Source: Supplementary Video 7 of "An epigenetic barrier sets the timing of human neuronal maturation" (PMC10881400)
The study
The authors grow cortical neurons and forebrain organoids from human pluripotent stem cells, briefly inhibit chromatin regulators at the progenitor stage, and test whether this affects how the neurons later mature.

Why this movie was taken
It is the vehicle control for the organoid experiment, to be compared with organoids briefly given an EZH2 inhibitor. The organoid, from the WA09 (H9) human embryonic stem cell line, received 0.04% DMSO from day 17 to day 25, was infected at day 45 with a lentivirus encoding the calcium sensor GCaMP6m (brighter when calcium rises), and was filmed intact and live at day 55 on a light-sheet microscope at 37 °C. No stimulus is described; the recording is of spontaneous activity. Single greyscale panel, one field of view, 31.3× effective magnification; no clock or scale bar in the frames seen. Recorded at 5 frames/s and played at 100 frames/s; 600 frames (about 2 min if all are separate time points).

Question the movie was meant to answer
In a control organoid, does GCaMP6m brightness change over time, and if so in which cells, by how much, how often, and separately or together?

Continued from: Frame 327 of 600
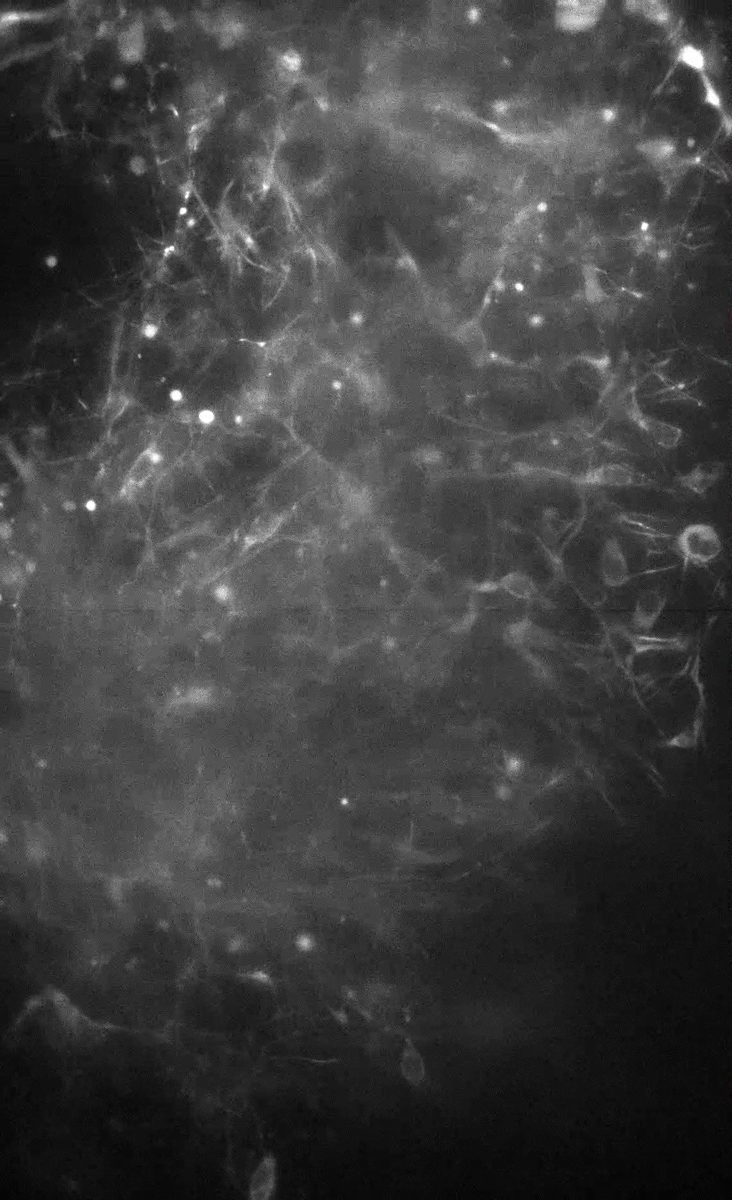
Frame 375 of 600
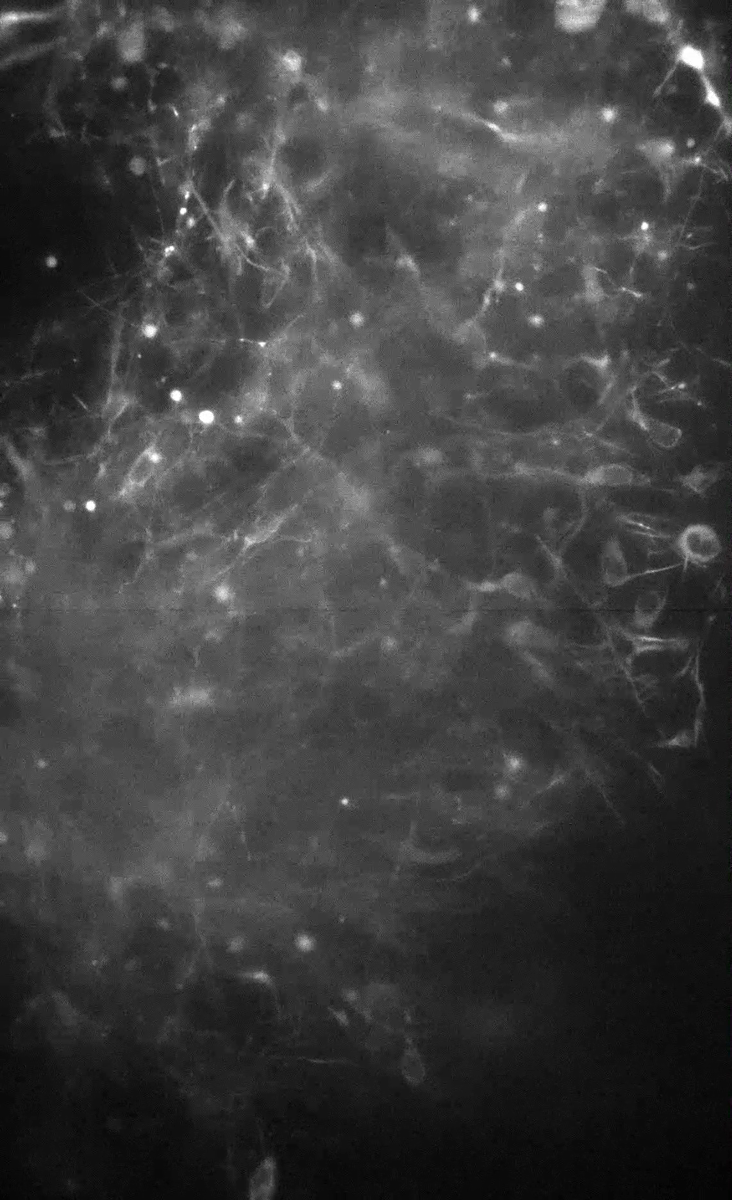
Several separate processes and one whole cell raise calcium within a few frames, the most nearly coincident activity so far in this control. At frame 354 GCaMP6m jumps in two places together: a thin process between an oval soma and the bright-rimmed cell at the organoid's edge, and a long process deeper in the tissue. Two frames later a cell at the upper margin begins to fill, peaking at frame 360 as one of the strongest events in the movie. A thin, beaded process running from it lights in step along its whole course, deep into the tissue.

That process is probably the cell's axon invaded by spikes, showing that a young neuron here already reaches far. It crosses the bipolar neuron's thick process, yet the bipolar cell stays at rest through frame 375, so no fast excitation is seen at the crossing, where the two may not even touch.

The two processes at 354 share an onset, so they may belong to one cell, to coupled cells or to cells with a common input. A lag of about 0.4 s, or half that, before the upper-margin cell allows a relayed input or chance. All three decay alone, within about 20–25 frames.

The arched cell meanwhile fades gradually, reaching rest by about frame 361, when these events are already under way.

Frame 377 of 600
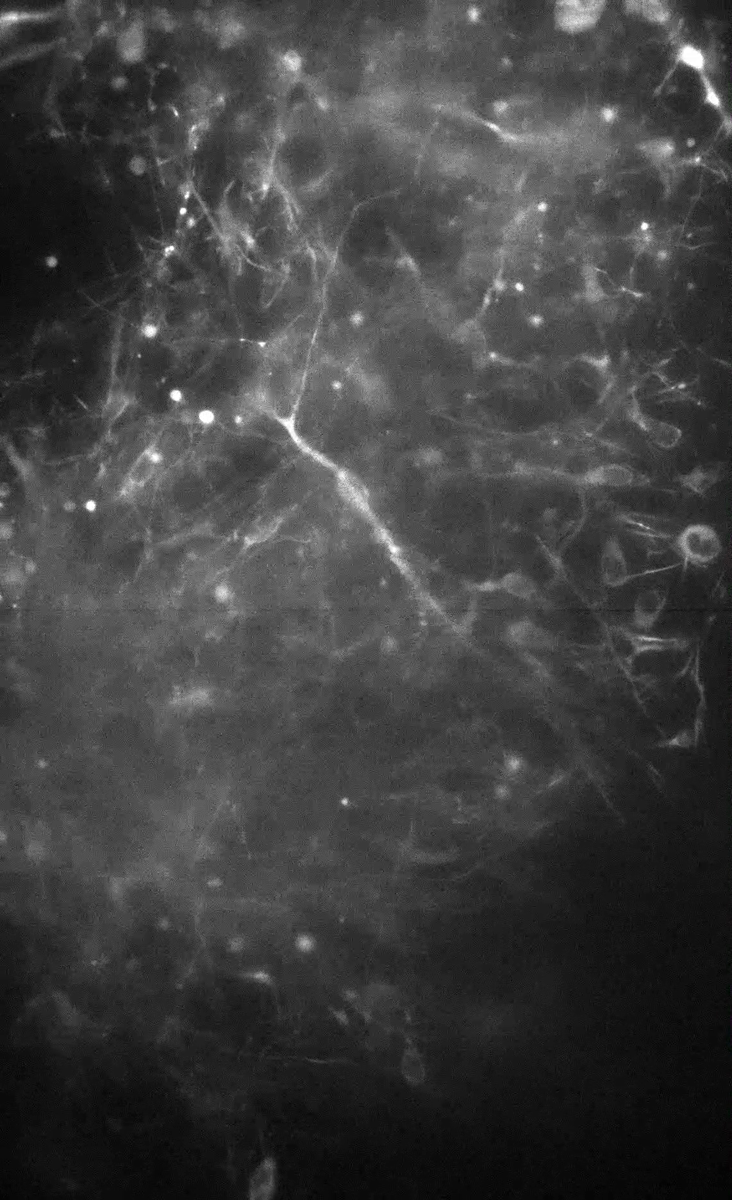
The same bipolar neuron is firing a third time. It is at rest in frame 375. One frame later GCaMP6m fills its soma, the thick process to the fork and most of the tapering process, and by frame 377 these are brighter and the thin branch shows past its bend and on toward the upper margin.

This repeats the earlier pattern of onset, with soma and far branch rising in the same frames, again pointing to spikes opening voltage-gated channels along the whole cell rather than a slow wave from internal stores. The peak is close to those of the first two events, so each probably carries a similar burst.

The silent gap is now about 118 frames (roughly 24 s, or 12 s if frames are duplicated), half the previous one of about 244. A strictly regular pacemaker is therefore unlikely; irregular synaptic input or a membrane drifting near threshold fits better.

The edge and deep processes and the upper-margin cell lit 20–22 frames earlier, too long for direct fast synaptic transmission, and they do not brighten again now. Neither the hooked cell nor the edge somata join in, so this cell still appears to fire alone.

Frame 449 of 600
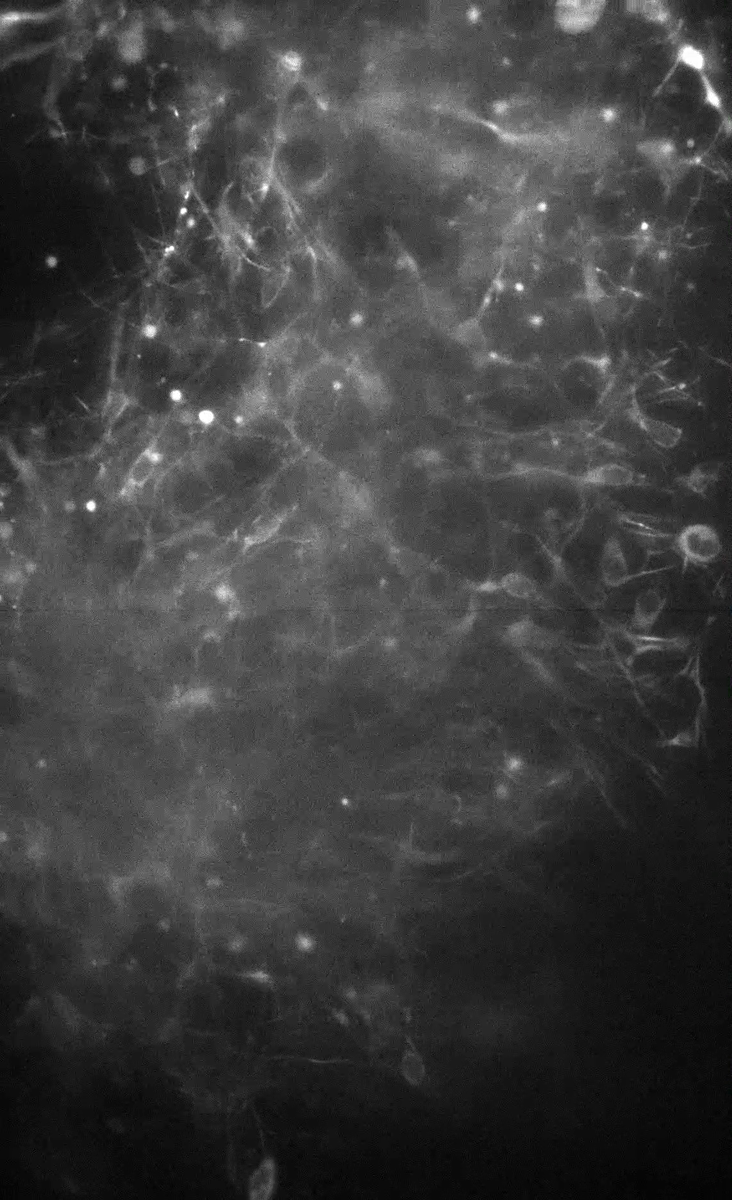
The bipolar neuron has cleared its third calcium load and returned to rest. Its GCaMP6m signal halves by about frame 384 and is down to a tenth of its rise by 403, and it does not refill through 449. Recovery in roughly 26 frames (about 5 s, or half that if frames are duplicated) is close to the first two events, so extrusion and uptake seem to work consistently, with no visible calcium build-up.

Two other structures now become active. A small bright body pressed against an intense sphere in the interior, quiet until about frame 410, gives a weak rise, a sharp pulse at 421 and another at 442. Each pulse rises within a few frames. It could be a varicosity or small soma that has begun to fire in a train, or a damaged cell losing calcium control; lying beside a probable dying cell makes injury plausible. The sphere itself shows no such pulses.

From about frame 442 the broad process with the branched tip at the organoid's free edge also rises, peaking near 447 and still fading at 449. Its start falls close to the small body's second pulse, but the two are far apart and the first pulse had no such partner, so chance is enough to explain it.

The arched cell and the processes that lit around frame 354 stay quiet.

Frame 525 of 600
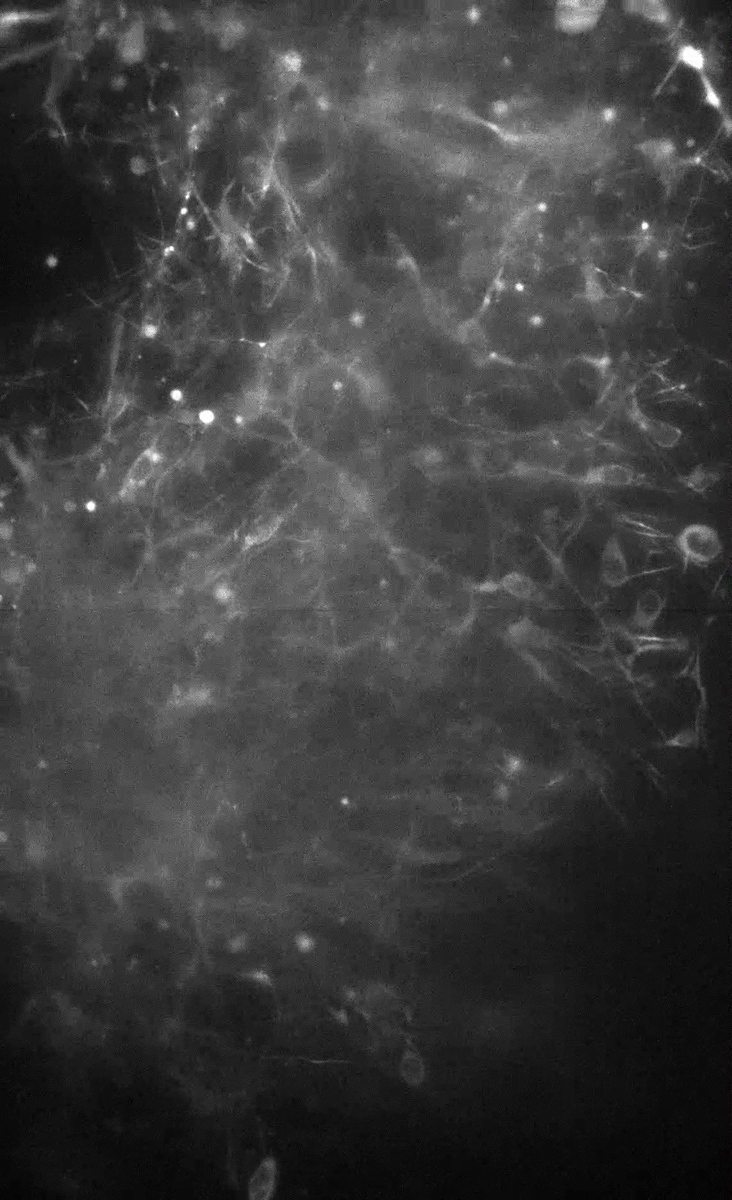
Activity continues in several scattered cells while the bipolar neuron stays at rest, now quiet for about 148 frames since its third event. The small body beside the intense sphere gives its largest pulse near frame 464 and then settles, ending a train of pulses spread over some 50 frames. The broad process with the branched tip at the organoid's free edge fires at frame 502 and again at 522, a gap of only 20 frames (about 4 s, or half that if frames are duplicated) after much longer silences. It is at its second peak now. A brief rise also lights a small spot in the tissue around 496–507.

From frame 511 a spindle-shaped cell, not active before, fills with calcium, peaks at 514 and falls to half by about 519. One end of it points toward the bipolar neuron's tapering process, yet the bipolar neuron does not respond, so there is no sign of an effective connection.

Single, paired and trained events in different cells suggest that each follows its own irregular drive. The arched cell, the upper-margin cell and the processes that lit around frame 354 do not repeat. Visible activity in this control therefore stays cell by cell. The movie still cannot tell whether weak synaptic drive or low excitability limits it.

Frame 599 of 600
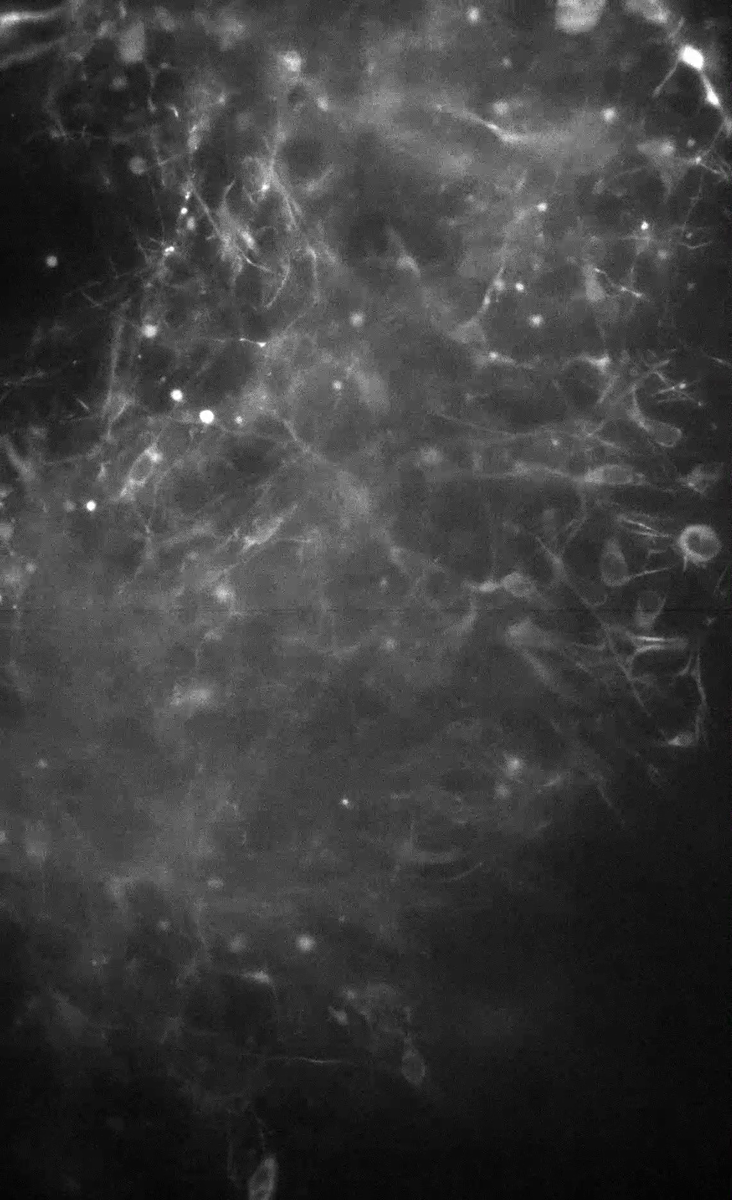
The upper-margin cell fires again, with its axon-like process, followed closely by a second group of processes. From frame 578 GCaMP6m fills the cell, which peaks near 583. The same thin process seen around frame 360 lights along the same course in step with it. Repeating one path after about 222 frames supports a single neuron with a long axon over separate neurites firing by chance. It again crosses the bipolar neuron's thick process, and the bipolar neuron again stays at rest, leaving it at three events.

About five frames later, from 583, calcium rises strongly where several neurites converge and along a curved process below, peaking at 585. Fast onset favours a spike or burst. The lag of about 1 s, or half that, is long for direct fast transmission, and this group was silent when the upper-margin cell first fired, so chance or a variable polysynaptic path remains open. The edge and deep processes that lit with that first event are silent now. By 599 the convergence is almost at rest and the upper-margin cell still fading.

Earlier, around 544–567, a long thin neurite past the foot of the beaded neurite rose and fell alone.

Overall, this control shows sparse, irregular transients in a dozen or so separate cells or processes, with no field-wide synchrony.

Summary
In this control organoid, depolarization probably opens voltage-gated channels, calcium enters and brightens GCaMP6m, and pumps, exchangers and store uptake restore rest. Most labelled cells stayed at resting calcium, but about a dozen separate cells or processes fired. One bipolar cell, probably a young neuron, filled with calcium three times, from frames 14, 258 and 376 (about 3, 52 and 75 s, or half that if frames are duplicated). Each time its soma and a thin branch reaching toward the upper margin lit together and recovered over roughly 18–26 frames. An arched cell fired near frame 82, then twice in succession at 302 and 324; a deep cell at 8 and 180; a process with a growth-cone-like tip weakly near 20, then at 126, 442, 502 and 522. Two separate processes rose at 354, just before an upper-margin cell with a long axon-like process, which fired again at 578, just before a neighbouring group at 583. A few hazy bodies changed slowly. No wave or field-wide synchrony appeared. Low excitability and weak synaptic drive both remain possible limits.

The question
Mostly answered for this field. GCaMP6m brightness changes in scattered cells, usually one to five times each in about 2 min, or 1 min. In the bipolar cell the signal above surrounding haze rose about fivefold each time, to nearly the same peak; absolute change is uncertain because haze hides the true baseline. Onsets took one to a few frames in most cells. Most activity was separate. Small groups started within a few frames of each other at 265, 354–356 and 578–583, but in the last two the partners differed although the upper-margin cell was the same, so a fixed ensemble is not shown. The companion field from an organoid given the EZH2 inhibitor had transients over about 23% of its area against 5% here by the same detection, but one field each, with unequal labelling, cannot establish an effect.

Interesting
1. The bipolar cell repeats nearly the same whole-cell event after unequal gaps (about 244 and 118 frames). Irregular synaptic input, or a membrane drifting near threshold, could trigger it. The repetition is certain; its cause and the cell's neuronal identity are not. Patch recording with glutamate and GABA receptor blockers, then tetrodotoxin, would test the drive; doublecortin and SOX2 staining would test identity.

2. The upper-margin cell lit the same long, thin process at 356 and 578. I am fairly confident this is one cell with an axon. It crosses the bipolar neuron, which did not respond in the following frames, so either no working synapse exists there or the two lie at different depths. Sparse labelling, optogenetic firing of one cell and recording from the other would test this.

3. Fast events differ from the slow rises in hazy bodies near the upper margin, such as the patch peaking near frame 250. These could be progenitor or glial store release, or summed weak firing in cells out of focus. Confidence is low. Volumetric imaging with tetrodotoxin or store depletion, and gap-junction blockers for the group near 265, could separate these.

